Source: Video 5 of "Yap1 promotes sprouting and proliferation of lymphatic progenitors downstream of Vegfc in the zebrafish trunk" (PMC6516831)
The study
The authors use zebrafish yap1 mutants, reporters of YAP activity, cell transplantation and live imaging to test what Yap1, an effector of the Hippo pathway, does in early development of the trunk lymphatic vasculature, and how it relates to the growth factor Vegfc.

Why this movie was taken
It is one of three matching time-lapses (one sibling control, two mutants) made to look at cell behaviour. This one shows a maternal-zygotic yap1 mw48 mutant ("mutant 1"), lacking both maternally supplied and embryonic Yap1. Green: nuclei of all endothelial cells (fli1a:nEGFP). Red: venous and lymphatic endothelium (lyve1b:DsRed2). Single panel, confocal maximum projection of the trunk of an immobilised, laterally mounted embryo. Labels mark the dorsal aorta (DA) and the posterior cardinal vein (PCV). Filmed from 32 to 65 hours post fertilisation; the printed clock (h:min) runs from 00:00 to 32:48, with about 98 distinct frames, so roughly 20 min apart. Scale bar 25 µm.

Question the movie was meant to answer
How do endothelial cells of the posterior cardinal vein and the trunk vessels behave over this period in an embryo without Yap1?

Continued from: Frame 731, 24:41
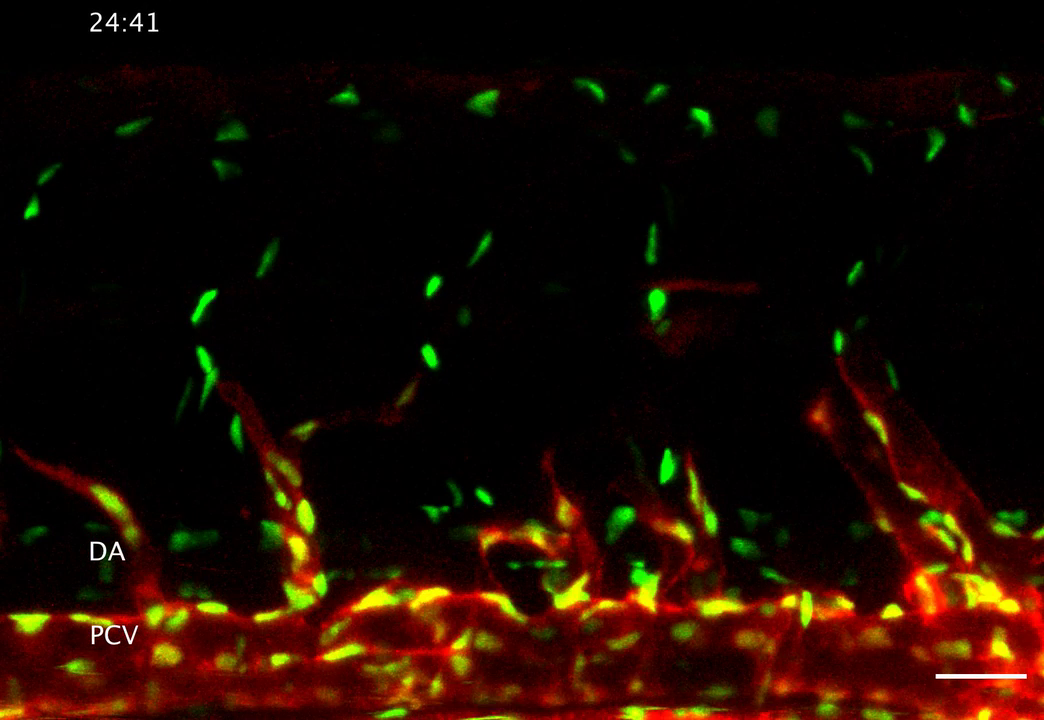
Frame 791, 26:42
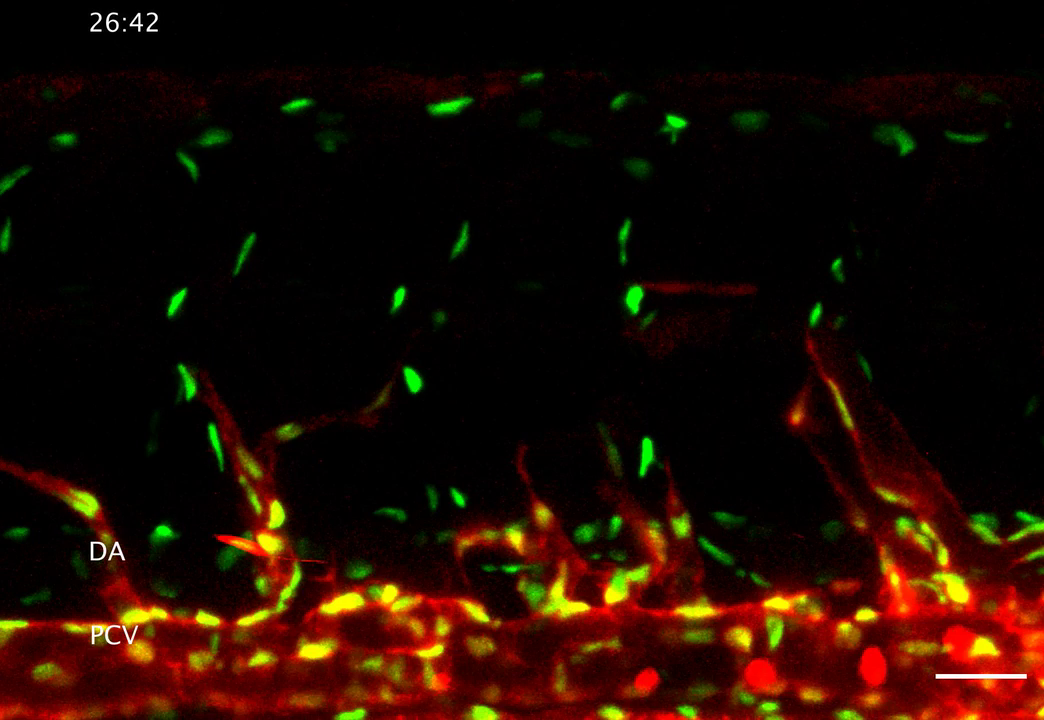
Vessel links are being consolidated, and two neighbouring venous sprouts join at their bases. Between the side-arm sprout and the sprout just posterior to it, a lyve1b:DsRed2-positive line spans about 20 µm above the venous roof: it brightens from about 25:00 and is continuous by 26:42, closing a loop with nuclei clustered beneath it. Sprouts that normally stay segmental are thus fusing near the vein, although projection cannot prove a shared lumen.

In the sprout followed longest, nuclei at the base stretch along its posterior edge from about 25:21, as cells lining a tube do, while the arterial pair slides a few micrometres ventrally along the process. At the arch, an arterial nucleus descends about 6 µm, mostly by 25:42, to lie beside the outer venous cell.

In the most posterior segment, the leading venous nucleus lengthens and climbs about 6 µm as the tip rises with the arterial nucleus above it. A new DsRed2-positive protrusion leaves the venous roof near the main sprout by 26:22, so the vein still initiates outgrowth without Yap1.

Intensely DsRed2-channel-bright bodies in the vein at 26:42 lack evident nuclear EGFP; they may be passing cells or autofluorescent material. At nearly 59 hpf, still no DsRed2-positive precursor has settled at the myoseptum.

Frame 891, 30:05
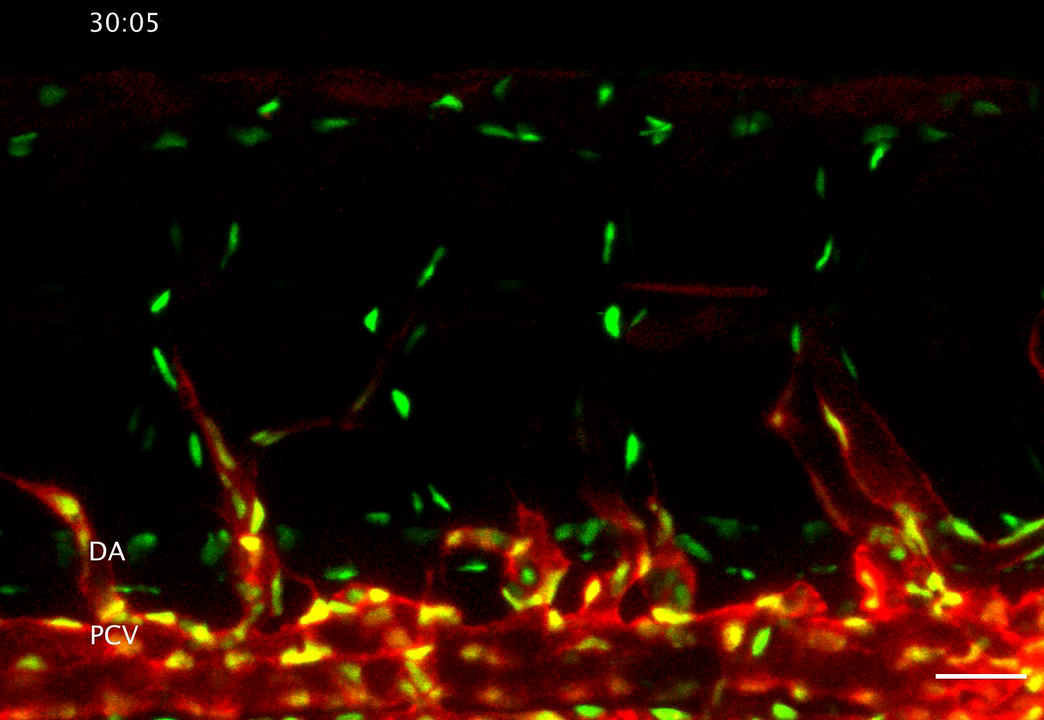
The venous sprouts are building loops at their bases and pulling in some leading protrusions, so remodelling now outweighs outgrowth. The lyve1b:DsRed2-positive bridge between the two middle sprouts holds, and nuclei come to stand as a pillar beneath it with dark gaps on either side. The upright tip of the first of these sprouts shortens by roughly 8–10 µm while its base broadens beside the aorta. In the most posterior segment, a pouch enlarges gradually from about 28:24, and the recent outgrowth from the venous roof becomes a blunt dome. The dark gaps could be lumens or tissue enclosed by the loops, and the pouches could be lumens or rounded-up cells; without visible flow I cannot tell. The side arm's link to the vein is no longer clearly continuous, so its loop may not have been stable.

The longest-followed sprout and its arch persist, and arterial nuclei slide about 5–6 µm ventrally toward the arch and posterior tip, keeping the two cell types in contact.

The DsRed2-bright bodies in the vein vanish, reappear elsewhere and vanish again, so they were moving, not fixed autofluorescence. At about 62 hpf, no DsRed2-positive precursor has clearly settled at the myoseptum; an edge entering posteriorly is too incomplete to identify.

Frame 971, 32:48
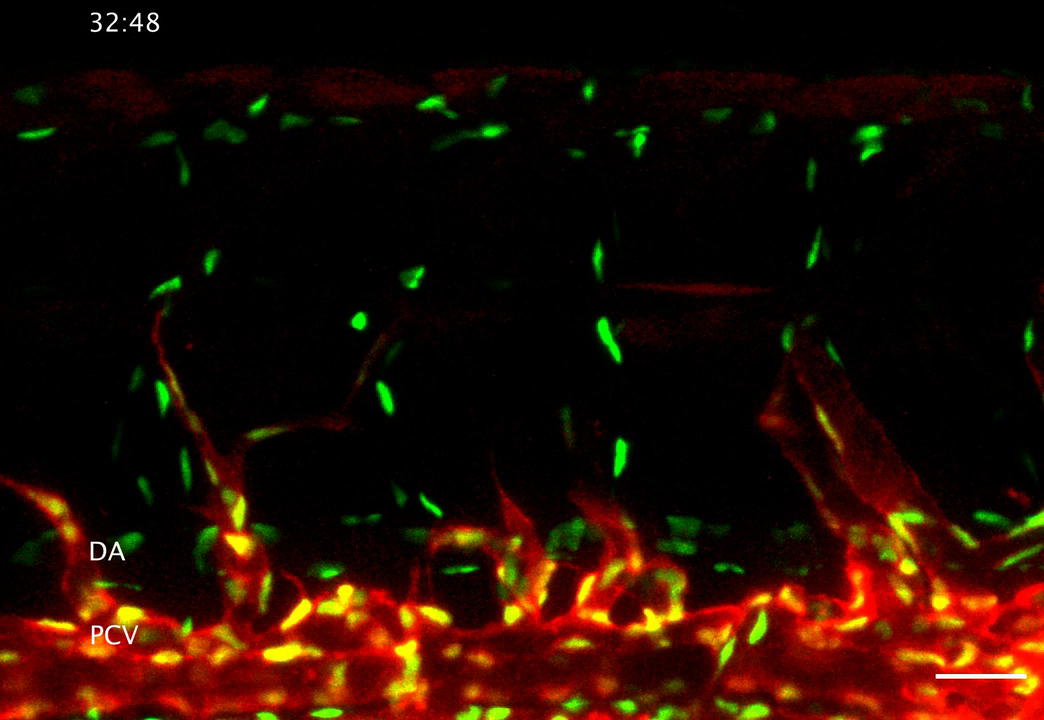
At the end of filming, venous cells advance again along established routes, in two places. In the longest-followed sprout, the lyve1b:DsRed2-positive process climbs about 11 µm along the artery since 30:05, half of it before 31:26, to about the level of the myoseptum. DsRed2-associated nuclei lengthen within it and the leading one moves up, while an arterial nucleus alongside slides ventrally about 7–8 µm. At the arch's far end, the outer venous cell does the same: its nucleus climbs roughly 15 µm into the process along the next artery. Both suggest venous and arterial cells rearranging along one vessel.

My view that sprouts were pulling in their protrusions was too strong: the first middle sprout regrows a fine tip by 30:46, although a nucleated spur on its neighbour disappears. The side arm again appears linked to the venous roof, and the bridge between the middle sprouts persists, its gaps rimmed by nuclei.

In the most posterior segment, the side branch keeps its tip at one height, about 25 µm above the aorta, without a precursor line forming from it.

By about 65 hpf, no DsRed2-positive precursor has clearly settled at the myoseptum. The posterior-edge process, now with a nucleus near its tip, remains too incomplete to identify. The matching sibling has a nearly continuous precursor line, so these cells have fallen short of it.

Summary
Endothelial cells leave the cardinal vein, send out protrusions, and move their nuclei and recruit followers behind them. At 00:00 (32 hpf), arterial intersegmental vessels were already in place without Yap1. By 04:23 a likely venous sprout showed lyve1b:DsRed2 processes, and by 07:26 several segments had sprouts past the aorta. The longest-followed leader reached about the height of the myoseptum by 08:27, put out a horizontal process there and lost it by about 10:28; its nucleus then fell back about 16 µm by 12:10, and probably 30 µm by 14:12, while a process stayed on the artery. Followers filled the sprouts, an arch of two cells bridged toward the neighbouring artery, and venous and arterial cells divided (clearest in a venous cell at 23:00–23:40). Between 16:14 and 16:34 two arterial nuclei vanished above one sprout. By 26:42 two neighbouring sprouts had joined at their bases, and the bridge lasted. From 30:05 the longest-followed process and the arch's outer cell climbed again. DsRed2 brightened overall, fitting continued expression and reporter build-up. At 32:48 (about 65 hpf) artery-associated links persisted, with no clear DsRed2-positive precursor settled at the myoseptum.

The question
Without maternal or embryonic Yap1, venous cells still emerge, protrude, migrate and divide, and build links beside arteries. What they do not clearly do here is settle at the myoseptum and spread along it. In the matching sibling, precursors reach that level by about 7–8 h of filming and form a nearly continuous line by about 16–17 h; in this mutant, sprouts reach similar heights and then stall, retreat or loop. The second mutant forms precursor-like strips in a few segments, the first by about 8 h, alongside loops and fused sprouts. So initiation survives, while the later settling step is impaired to a varying degree. The mutant arch runs horizontally about 25 µm above the aortic roof, roughly 10 µm below the precursor line's height in the sibling, so its cells could be misplaced precursors. Three embryos cannot give a frequency. Flow, shared lumens and thoracic duct formation are not established.

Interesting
1. Venous cells form hooked loops, an arch and a bridge between neighbouring sprouts beside the aorta (19:57–32:48). The second mutant also makes loops and fusions, and the sibling shows no comparable ones, so they are probably abnormal. Cells that fail to settle at the myoseptum may be diverted into extra venous links. Counting loops in more siblings and mutants, with dye injected into the blood, would test frequency and perfusion.

2. Arterial nuclei repeatedly slide ventrally while venous cells climb beside them. In wild type, cells of future venous intersegmental vessels move dorsally and those of arteries stay or shift slightly ventrally (PMC6737902), and venous flow drives upstream migration that displaces arterial cells (PMC6294260). Ventral sliding may therefore mean these vessels stay arterial, or that sprouts pull on them. The movement is clear, the cause a guess. Tracking with blood flow imaged, or stopped, would separate these.

3. The broad, faintly DsRed2-positive band in the most posterior segment has nuclei along its edges and narrows toward an artery. The sibling's venous intersegmental vessels look the same, so it is probably one of these, not muscle. Beside it a branch ends in a triangular tip that stays near one height from about 14:12 to 32:48; in the sibling a similarly shaped branch meets the precursor line. This may be a sprout stalled just before settling. Tracking its cells with a lymphatic marker such as Prox1 would test that.

